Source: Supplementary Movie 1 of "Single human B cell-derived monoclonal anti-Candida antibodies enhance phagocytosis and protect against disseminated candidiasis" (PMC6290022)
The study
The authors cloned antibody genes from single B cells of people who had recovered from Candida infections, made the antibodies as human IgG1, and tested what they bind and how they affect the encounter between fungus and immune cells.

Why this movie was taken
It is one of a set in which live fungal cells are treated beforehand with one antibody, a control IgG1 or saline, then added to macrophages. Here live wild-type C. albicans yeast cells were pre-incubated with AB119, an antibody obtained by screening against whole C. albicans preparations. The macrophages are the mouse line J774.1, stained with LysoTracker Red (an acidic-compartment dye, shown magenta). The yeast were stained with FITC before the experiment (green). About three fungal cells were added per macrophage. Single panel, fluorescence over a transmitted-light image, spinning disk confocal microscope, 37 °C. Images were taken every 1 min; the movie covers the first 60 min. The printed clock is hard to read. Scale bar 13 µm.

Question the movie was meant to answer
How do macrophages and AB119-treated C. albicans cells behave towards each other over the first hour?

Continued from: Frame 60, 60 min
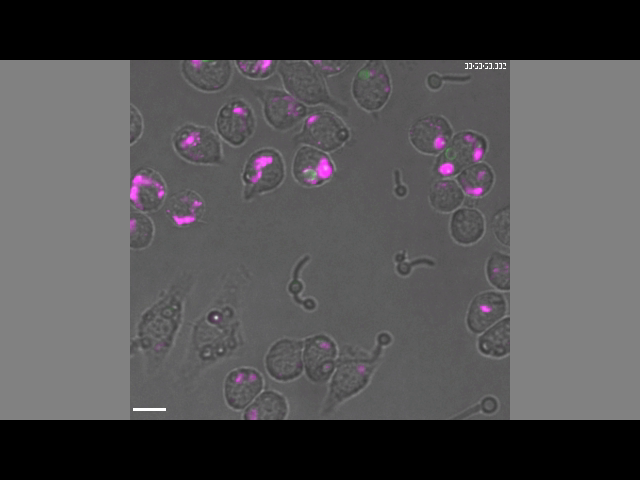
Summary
J774.1 macrophages recognise yeast at their surface, probably through Fcγ and lectin receptors, extend actin-driven processes, and pull prey into phagosomes. Uptake was fastest early. Macrophages held or touched several yeast at 0 min, wrapped or reeled in more within one to two minutes (1–5 min), and caught settling arrivals through about 22 min, with a few more at 28–31 and 42–45 min. Single cells took several yeast, and neighbours split a catch at 13–14 min. One macrophage with no visible yeast apparently divided at 24–26 min.

Processing was harder to read. Internal yeast often lost FITC within one minute, which fits acidification, but free yeast also darkened, and a dark free pair became bright again when lifted, so height in the imaged slice matters. LysoTracker-positive area halved in the first 7 min, so early rims could be missed. Some phagosomes nevertheless became LysoTracker-positive over the whole yeast, by about 25, 35–42 and 50–60 min.

Fungi that escaped capture formed projections by 27 min, and by 60 min the longest were germ tubes roughly 10–12 µm long. Macrophages still engulfed an elongated fungus (37–40 min) and a germinated pair (47–51 min), and one was wrapping a filament at 60 min.

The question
Partly answered. Macrophages actively find, pull in and engulf AB119-treated yeast, mostly within minutes of contact; 0–5, 7–16 and 47–51 min show this best. J774.1 cells elsewhere engulf untreated C. albicans in about 7 min after contact [PMC3305454], so speed alone does not reveal an antibody effect. Internal yeast form no clearly visible hyphae and pierce no macrophage, whereas uncaptured yeast germinate in reach of, or away from, macrophages (27–60 min). AB119 therefore did not visibly prevent filamentation under these conditions.

In the study's control IgG1 and saline movies, macrophages also take up some yeast and free yeast also germinate. Many more fungi remain free at 60 min with control IgG1 (more than 25 in view, against about eight here), and one yeast there lay against a macrophage for about 20 min before uptake. That fits better uptake with AB119, but these are single fields with different fungal loads, and antibody binding is not visible. Fungal killing is not measured, and phagosomal pH remains uncertain. Replicate movies scored for contact-to-engulfment times are needed.

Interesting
1. Free yeast made germ tubes while internal yeast showed none clearly. Phagosomes may restrain filamentation through acidity, nutrient limitation or killing. In other work wild-type C. albicans extended hyphae as well inside phagosomes as outside [PMC4324242], so the difference is notable. I am confident about the free tubes and only moderately about the difference, since internal tubes could bend out of focus. Volume imaging with a hypha-specific reporter, with and without V-ATPase inhibition, would test it.

2. Macrophages handled filaments in two ways: reeling in a germinated pair, and advancing along a nearly stationary tube. Prey attachment or orientation may decide which works; length below 20 µm did not change engulfment speed elsewhere [PMC3305454]. Confidence is moderate, from single cases. Membrane and actin reporters, with fungi of different adhesion and orientation, could separate these.

3. Phagosomes matured on very different schedules: a few filled with LysoTracker, while neighbours stayed unlabelled or kept FITC for many minutes. Such a spread fits earlier work, where few phagosomes with live C. albicans became LysoTracker-positive in J774.1 cells [PMC4324242]. Confidence is good that LysoTracker differs between phagosomes and low for any timing from FITC. A ratiometric pH dye with a closure marker and LAMP1 reporter would resolve the order.

